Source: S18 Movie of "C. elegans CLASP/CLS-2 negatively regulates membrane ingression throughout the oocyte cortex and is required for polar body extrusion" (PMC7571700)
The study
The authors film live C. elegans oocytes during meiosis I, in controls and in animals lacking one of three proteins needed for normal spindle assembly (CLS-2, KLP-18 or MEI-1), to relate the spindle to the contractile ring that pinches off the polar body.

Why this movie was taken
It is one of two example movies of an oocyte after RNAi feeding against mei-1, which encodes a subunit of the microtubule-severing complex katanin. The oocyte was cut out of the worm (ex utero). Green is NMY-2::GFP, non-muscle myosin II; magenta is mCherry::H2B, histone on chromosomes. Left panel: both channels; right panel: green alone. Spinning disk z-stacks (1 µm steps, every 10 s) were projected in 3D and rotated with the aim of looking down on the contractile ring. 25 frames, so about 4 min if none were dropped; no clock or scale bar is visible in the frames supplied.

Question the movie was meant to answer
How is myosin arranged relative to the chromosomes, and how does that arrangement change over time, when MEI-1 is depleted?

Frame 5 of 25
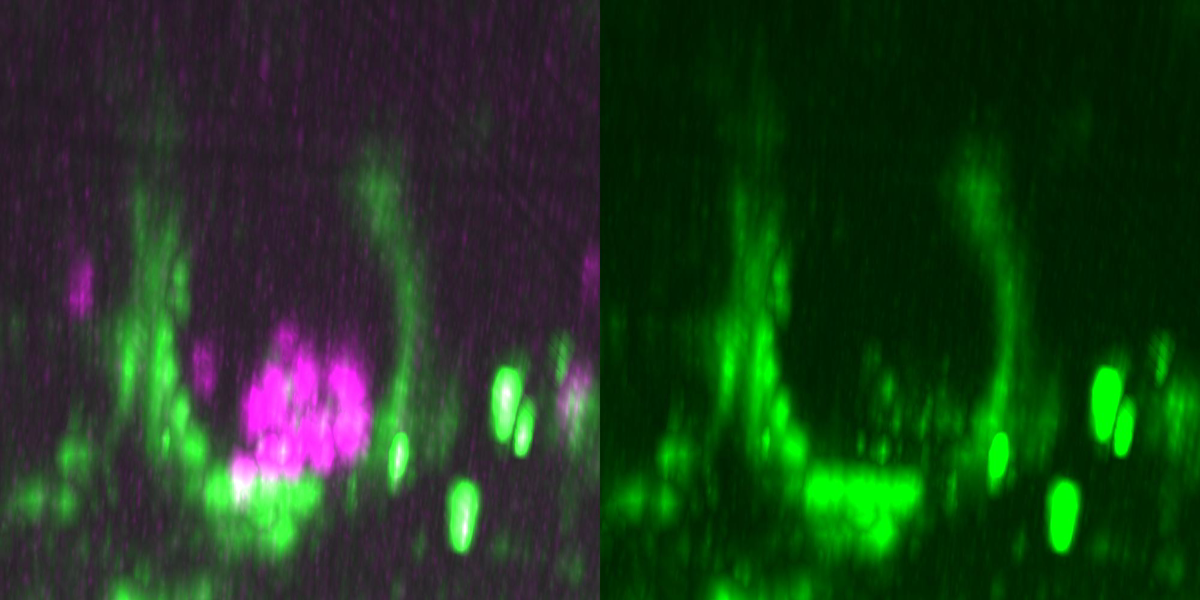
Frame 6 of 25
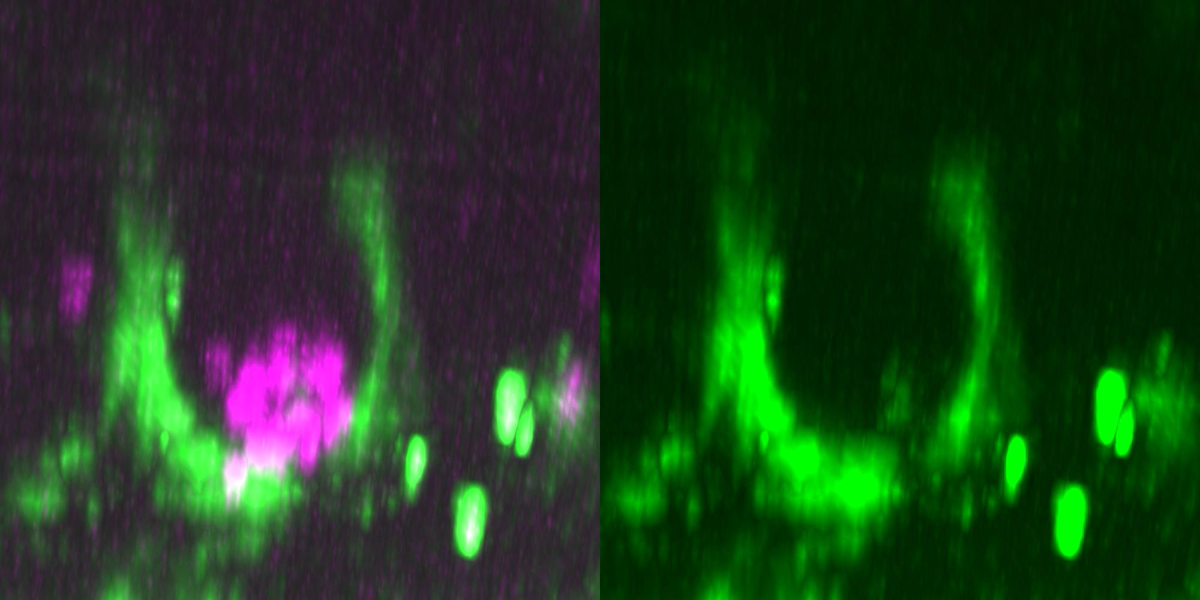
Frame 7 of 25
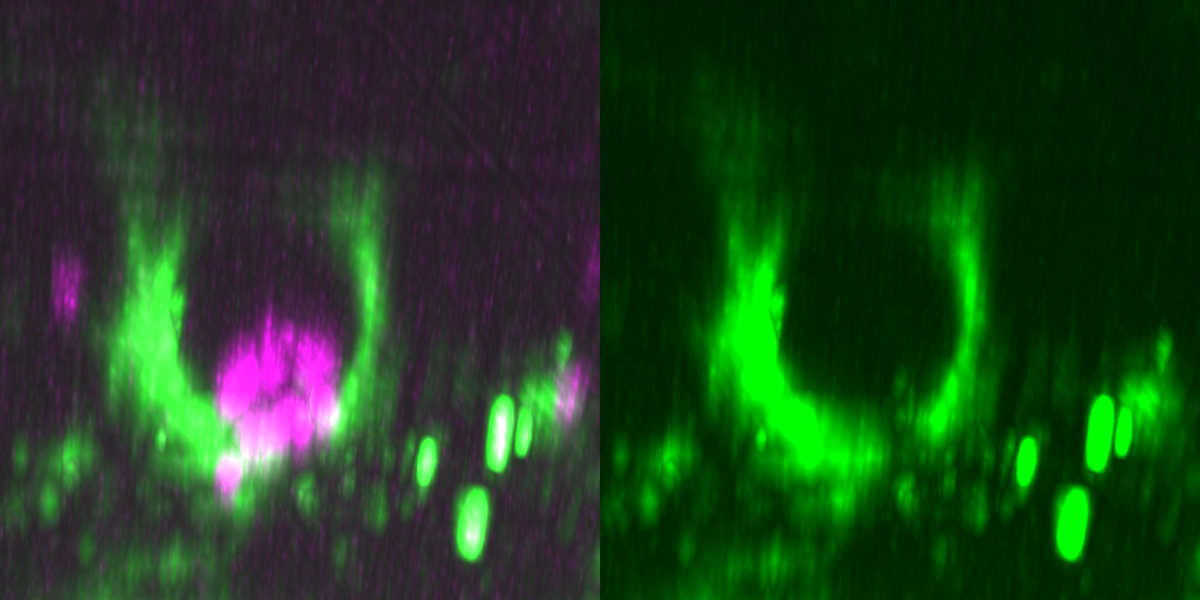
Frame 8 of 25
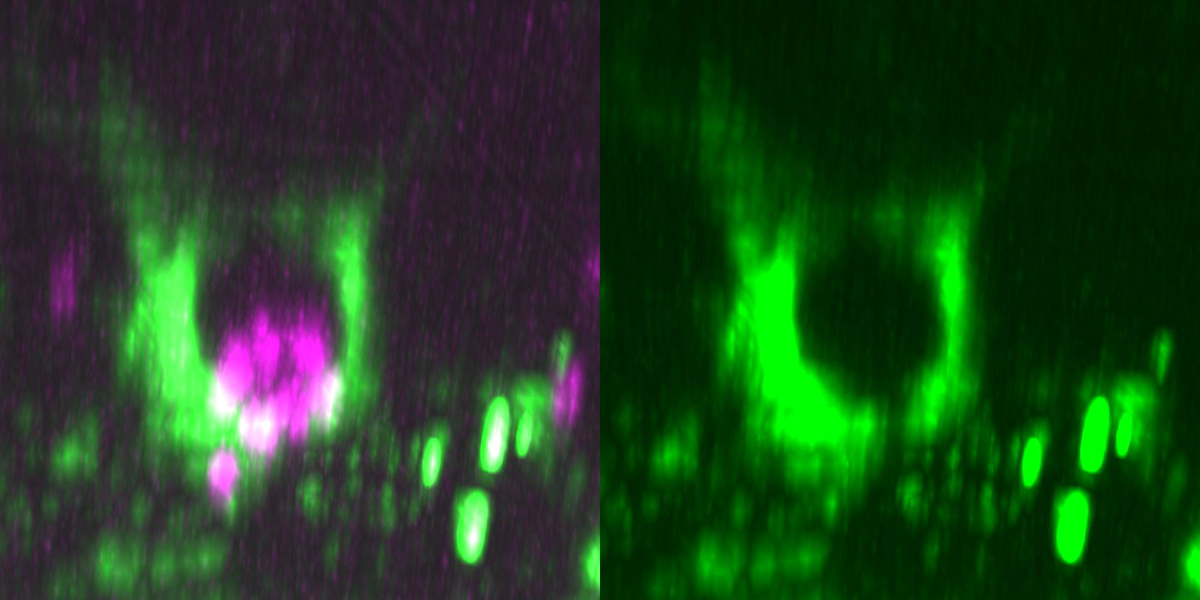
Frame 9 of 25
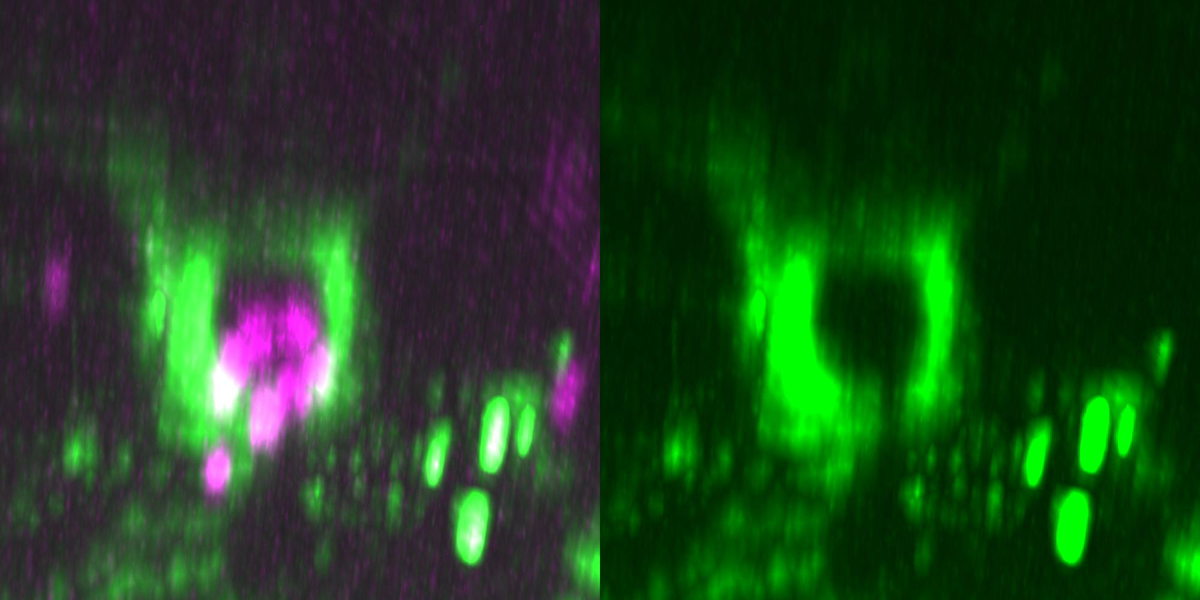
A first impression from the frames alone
A histone body leaves the cluster through the myosin-poor basal side and stays outside. Seen: the lowest histone body is part of the cluster through frame 5, projects past the basal NMY-2 by frames 6-7, and is separated by a clear gap from frame 8. It then stays almost fixed relative to granules while the cluster travels away with the ring. It remains compact and bright to frame 25 and never visibly rejoins. Inference: one bivalent or homolog may have been left on the other side of the incomplete ring, held by cortex or by its own microtubules. If so, a single chromosome could be partitioned even though ring closure fails overall. Its depth, and so its side of the ring, is unknown.

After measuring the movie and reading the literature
A histone dot separates from the chromosome cluster
In one worm egg depleted of the microtubule cutter katanin, a small bright histone-marked body comes apart from the chromosome cluster and stays put while the cluster moves away, but this flattened view cannot show whether it is a stranded chromosome or a nearby sperm nucleus, or on which side of the myosin ring it lies.

The deciding tests could not be run: there is no z-stack, membrane or tubulin channel, and chromosomes could not be counted. The count is one body in one oocyte, with no clean repeat in five other movies.

Oocytes depleted of katanin build an apolar spindle, and their myosin ring often constricts and reopens. The first reader saw a histone body leave the cluster and wondered whether one chromosome had been stranded across the ring.

The separation is real in the projection. The body is the lowest lobe of the histone signal in frames 3-5, necks off at 6-7 and is separate in all later frames. Its distance from the cluster centre doubles, from 87 to 184-194 pixels, and it keeps its brightness. From frame 5 it holds a nearly constant offset from an unrelated dim red body, and from frame 14 it does not move sideways; the cluster is what leaves. A 51-pixel drop at frame 13 is a shift of the whole view.

The exit route is not confirmed. While emerging, the body overlaps strong myosin; the thin sector appears later, and the body lies at its border. Depth across the ring has been projected away, so its side is unknown.

Its identity is nearly a draw. For oocyte chromatin (about 50%): its resting place is dark in frames 1-3, so it came from within the cluster's outline, and it is as bright as chromosomes and brighter than other isolated bodies. For an adjacent sperm nucleus (about 43%): the Methods mention adjacent sperm; its size equals that of another stray body in the same field; and in the cls-2 movie S13 a flanking body is separate in frames 1-12, fused with the cluster in projection in 13-18, and separate again from 19. That control shows that leaving the silhouette is not proof of having been part of the cluster.

The paper plots this oocyte in S10 Fig row 5 with the body visible and unremarked, and scores extrusion as failed. With a membrane marker, Fig 3H and S6 Fig already show mei-1(RNAi) oocytes with chromosomes both inside and outside the lobe, and in S9 a chromosome group splits off and regroups. In him-8 oocytes, the contractile ring is known to capture single lagging chromosomes.

What remains is a tracked separation of one small body. Cause, tether and partitioning are untested. Viewing the original stack from the side should settle which side it lies on.

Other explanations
1) Adjacent sperm nucleus or other body outside the egg, first overlapping the cluster in projection and then uncovered (about 43%). For: Methods mention 'adjacent sperm'; isolated red bodies occur in this field (A, B), in S10 Fig row 6, S8 Fig and S13. Positive control: in S13 the left flanking body is separate in f1-12, merged with the cluster in f13-18 and separate again in f19-28 (threshold components). Body size equals that of B. Against: dark predicted position at f1-3, though a body moving on the surface could evade this; brighter than A and B, though S13 strays also saturate under that movie's scaling. The identity of A, B and the S13 bodies as sperm is itself inferred.
2) Fertilising sperm DNA inside the egg near the spindle (about 4%). For: in 12 of 51 mei-1(RNAi) sequences sperm contents came within 5.5 um of the spindle. Against: in 12 of 12 it then stopped relative to the spindle; here the distance grows.
3) Green bleed-through or view shift (about 3%). Against: green at the body falls to 39-57 in f20-25 (78 or below from f15) while red stays near 250; the frame-13 jump comes after separation.
4) Cortical or microtubule tether: a sub-case of the best explanation, untestable here.

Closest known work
Nearest: PMC7571700 (source, opened in passages): S10 Fig plots this body unremarked; Fig 3H and S6 Fig show part of a mei-1(RNAi) chromosome set outside the lobe with a membrane marker. What is left as new is only the timing and tracking of one small body in one oocyte.
PMC4412107 (opened, passages): in him-8 oocytes lagging univalents move as single units and are often captured by the ingressing ring. Same: single chromosomes handled separately by the ring. Differs: bipolar spindle, membrane marker, chromosome identity tested, extrusion succeeds.
PMC11288632 (opened, passages): mei-1(RNAi) sperm contents approach and are captured by the spindle. Same: extra DNA beside a mei-1(RNAi) spindle. Differs: approach, not separation.
PMC10569601 (opened, passages): same ex utero myosin and histone imaging; its analysis explicitly removes sperm-associated signal. No single stranded chromosome in the passages seen.

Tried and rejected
Z-step banding to set scale and viewing axis: no period in this movie, although the same test found 20, 10 and 6.7 px in S13. Chromosome count by watershed: lobes merge and saturate. Cluster area before and after separation (17.1k-17.4k px at f4, 5, 6 and 8, 16.7k at f7): does not tell a chromosome from an overlapping stray body. Body size against stray bodies: larger than A (17-23 x 36-52 px) but equal to B, so no discrimination. Body fixed to A throughout: rejected for f1-3. Automatic tracking of a further dim body D failed near the ring.

